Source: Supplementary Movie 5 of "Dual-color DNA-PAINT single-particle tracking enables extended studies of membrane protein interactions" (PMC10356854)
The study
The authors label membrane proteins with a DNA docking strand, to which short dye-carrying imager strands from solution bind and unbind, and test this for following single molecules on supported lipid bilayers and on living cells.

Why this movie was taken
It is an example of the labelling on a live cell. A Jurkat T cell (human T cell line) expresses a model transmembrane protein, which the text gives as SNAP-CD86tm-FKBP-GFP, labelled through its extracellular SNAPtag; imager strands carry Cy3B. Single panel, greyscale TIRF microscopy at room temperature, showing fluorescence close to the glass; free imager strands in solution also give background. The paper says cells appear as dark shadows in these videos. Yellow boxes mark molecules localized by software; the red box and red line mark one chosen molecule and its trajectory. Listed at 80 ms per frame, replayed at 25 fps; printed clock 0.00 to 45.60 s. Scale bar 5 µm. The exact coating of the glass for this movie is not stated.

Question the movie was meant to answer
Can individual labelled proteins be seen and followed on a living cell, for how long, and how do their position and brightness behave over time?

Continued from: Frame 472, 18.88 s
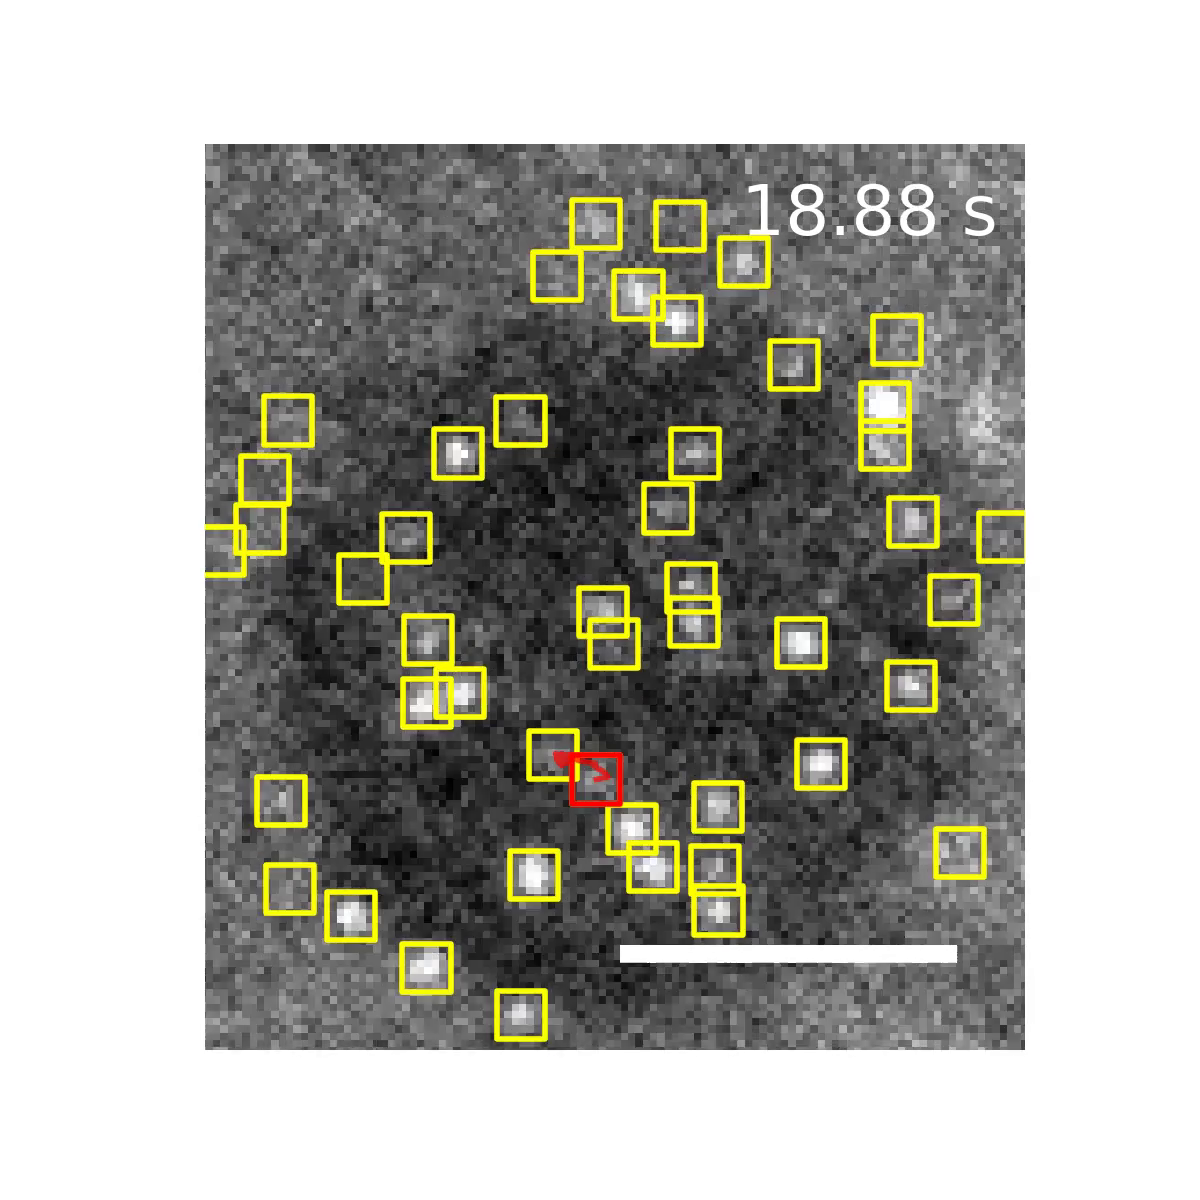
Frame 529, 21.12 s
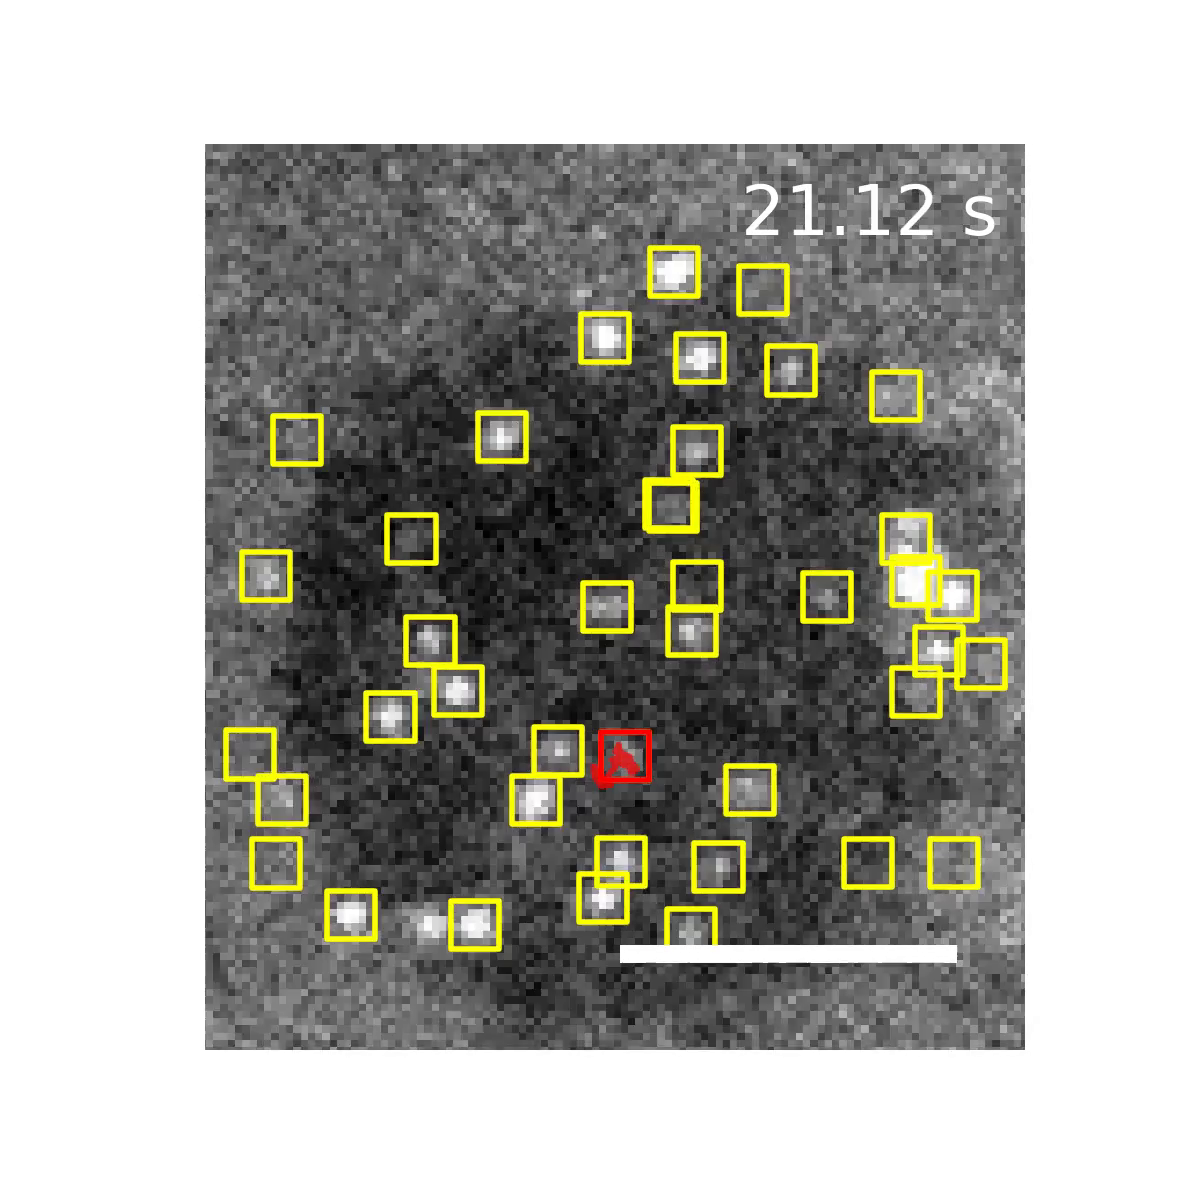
The selected protein now creeps through the membrane as a molecule separate from the fixed site. A spot stays at that site throughout while the tracked one, about half as bright as the first chosen protein had become, drifts from about 0.7 to 1 µm away. Two persistent spots mean that two molecules had been superimposed, rather than one protein moving on and leaving the site empty. Its steps suggest roughly 0.05 µm²/s, two to three times slower than the original bright molecule, perhaps through transient cortical hindrance, though the sample is short.

A bright protein right of centre stays nearly put until 20.32 s, then apparently moves at least 0.5 µm toward the cell margin. By 21.12 s its old site is empty and several molecules crowd that margin. Chance convergence or membrane coming closer to the glass could explain this; clustering is not shown. Another bright spot below it is lost from view after 19.60 s, by unbinding, bleaching or departure. Several dim central spots remain fixed, so the contact itself has not shifted.

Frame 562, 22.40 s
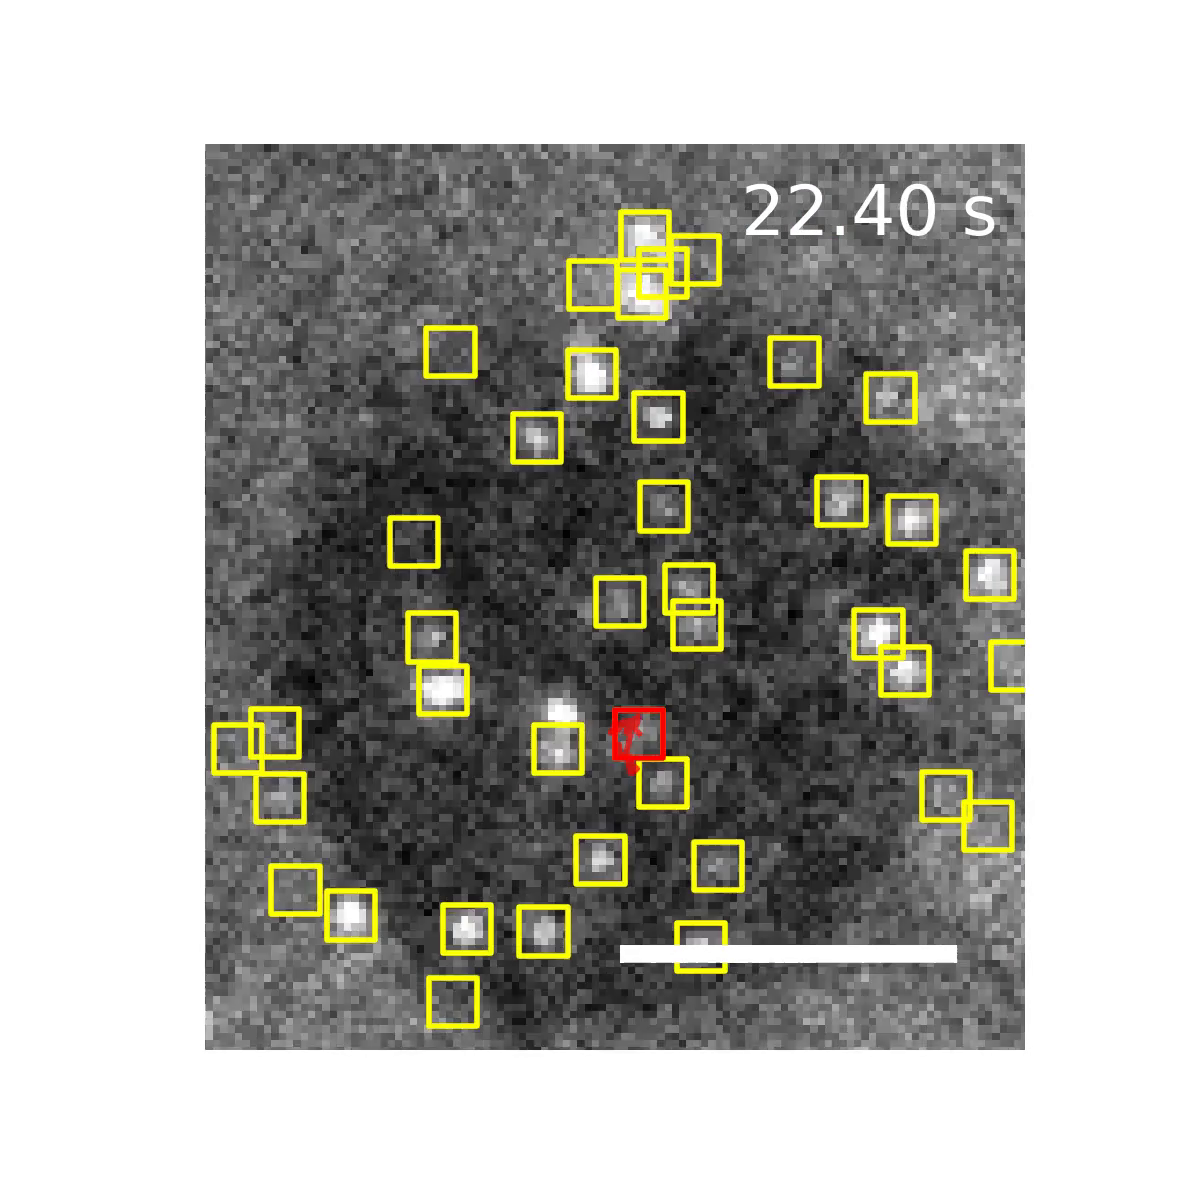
A bright membrane protein now crosses the fixed site without being captured. It starts about 0.8 µm away, overlaps the site at 21.60-21.76 s, emerges on the opposite side by 22.00 s, then turns back to within about 0.5 µm. A spot is visible again at the site's old position after the crossing. This is the kind of encounter that could have caused the earlier label swap. The bright protein goes unboxed after emerging, so a missing box does not mean a lost imager.

The selected protein stays slow and faint, moving about 0.5 µm in the first 0.24 s and then little more, consistent with my low estimate. Another molecule travels about 1.3 µm toward it, ending roughly 0.9 µm away, so its identity may soon become ambiguous again.

The crowd at the cell margin disperses within about half a second into separate spots, which favours chance convergence over stable clustering. Elsewhere, the wandering molecule to the left merges with a brighter neighbour by 22.40 s, but that does not show binding.

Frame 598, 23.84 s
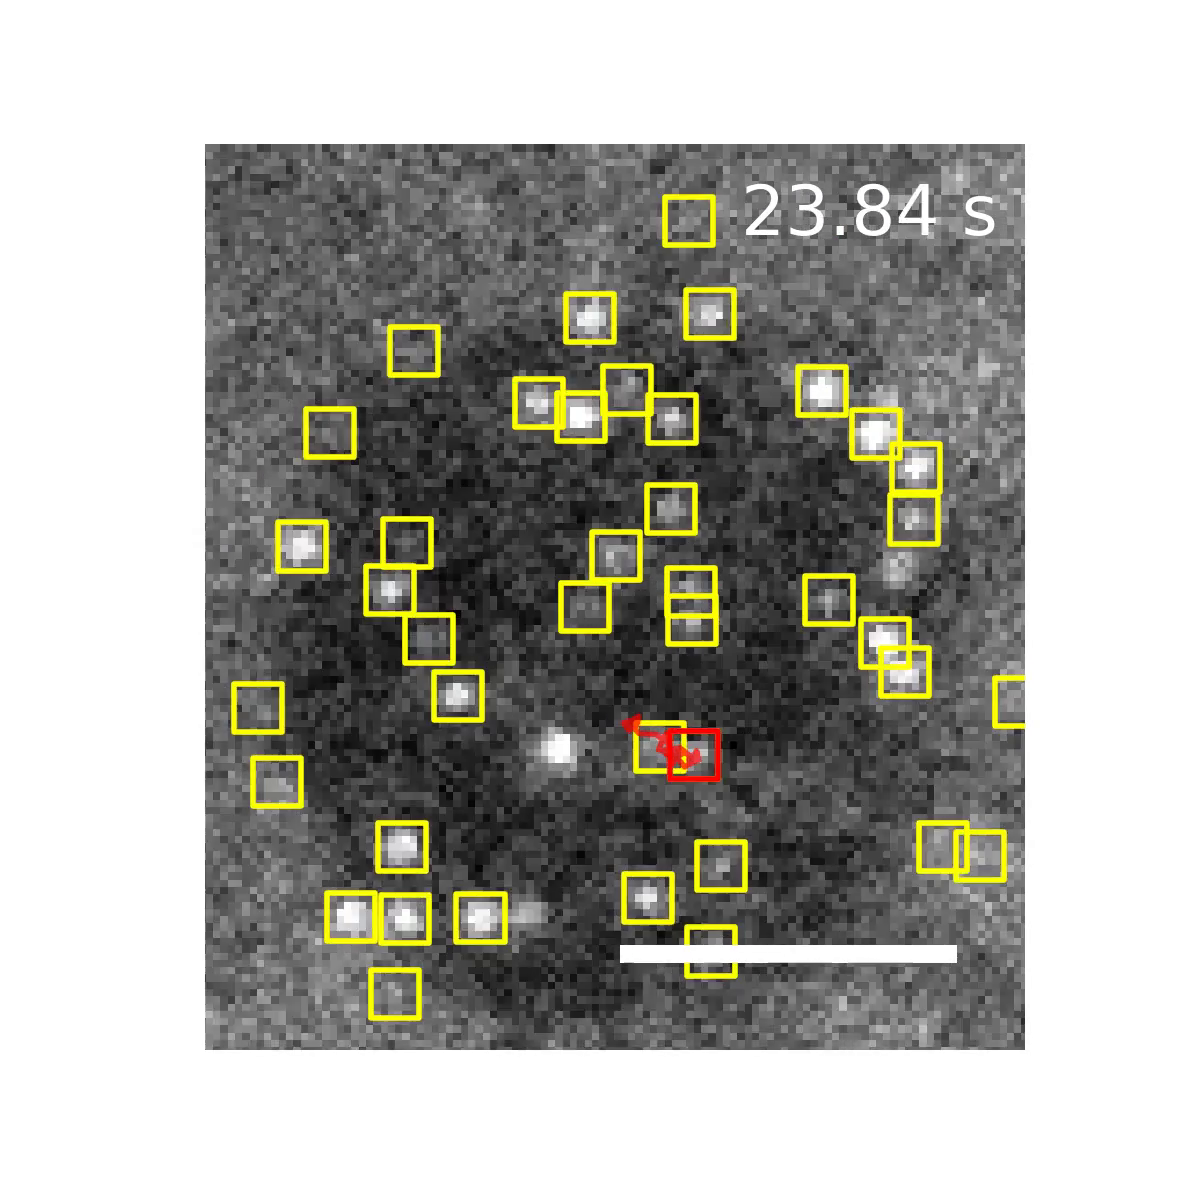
The selected protein meets the molecule that was nearing it, so its identity is uncertain again. Their signals overlap by 22.88 s and only one position is detected at 23.20-23.36 s. Two spots then emerge about 0.5 µm apart by 23.68 s. The selected track ends nearly 0.9 µm from where it began, but the labels may have swapped, so this cannot revise my slow-diffusion estimate. The separation gives no evidence of stable pairing.

The bright protein keeps returning to the fixed site. It merges there by 22.72 s, sits about 0.5 µm away at 23.36 s with a dimmer spot still at the site, and overlaps it again by 23.68 s. This qualifies my "without being captured": weak, transient retention is possible, though chance returns would look similar.

The merged pair to the left separates by 22.72 s, as expected for crossing paths. A bright spot newly seen near the upper right margin by 23.20 s, beside a dimmer one that persists, may be fresh imager binding or protein entering the illuminated layer.

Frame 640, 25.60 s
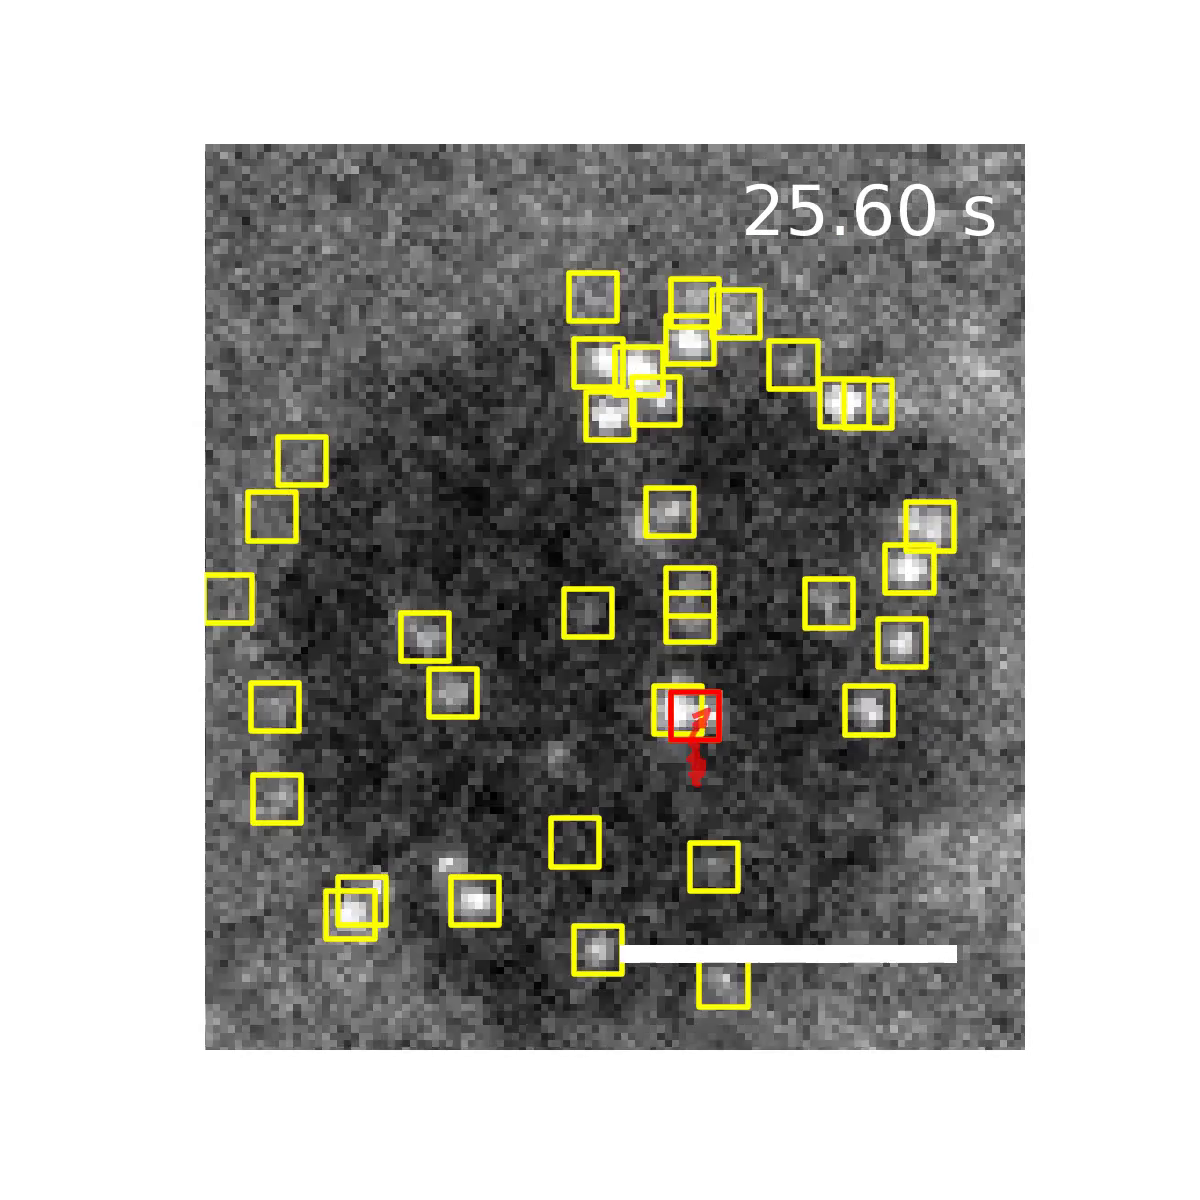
The bright protein leaves the fixed site, making lasting capture there unlikely. It is about 1 µm away by 24.16 s and ends roughly 2 µm from the site, in uneven steps suggesting about 0.2-0.3 µm²/s. A dim spot persists at the site, so the earlier extra brightness is best explained by two overlapping molecules.

The bright protein reaches the selected protein by 25.60 s, within about 0.2 µm, so another label swap is possible. The selected protein has moved only about 0.6 µm net, but its close companion merged with it by 24.72 s and is then no longer distinguishable, leaving its identity uncertain again.

At the left margin, a bright spot holds its place until 24.96 s and is gone by 25.28 s. Imager unbinding or bleaching fits this better than gradual departure, though a fast exit is possible. Nearer the centre, a protein creeps from about 1 µm to 0.35 µm of a fixed spot, supporting slow membrane mobility. Several proteins crowd the upper margin; clustering is not shown.

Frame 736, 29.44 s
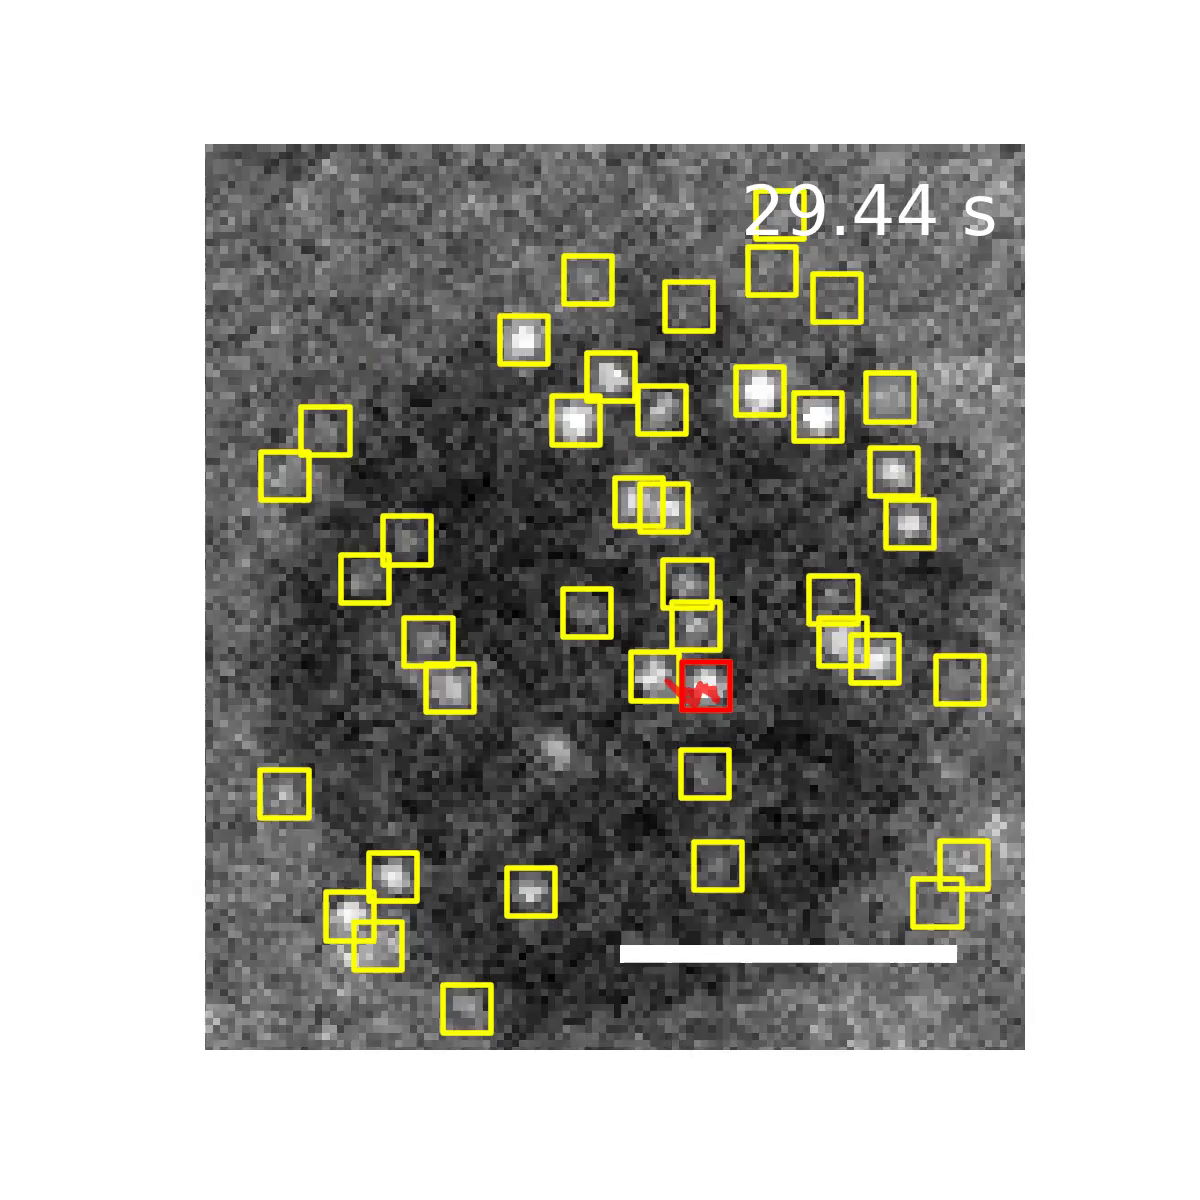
The selected protein, or whichever molecule now holds its label, remains slow: it stays within about 0.6 µm of its start and moves only about 0.4 µm net. Its steps give roughly 0.04 µm²/s, close to my earlier slow estimate, while a bright protein to its right takes steps suggesting about 0.2 µm²/s. Identity swaps weaken the comparison, but differences in local hindrance are plausible.

The signals merge brightly at 26.24 s, and by 28.16 s three resolved spots lie within about 1.1 µm. Overlapping dyes therefore probably supplied much of the brightness; dye loss or fresh binding may also contribute. The separation shows no stable complex.

At the upper margin, crowded proteins merge into an intense signal at 26.24-26.88 s, then spread into separate spots, again favouring chance crossing over clustering. Below them, the pair near the centre stays about 0.3-0.7 µm apart, close but resolved, so it lingers without evidence of dimerization. Several dim central spots remain fixed, so the cell has not shifted.

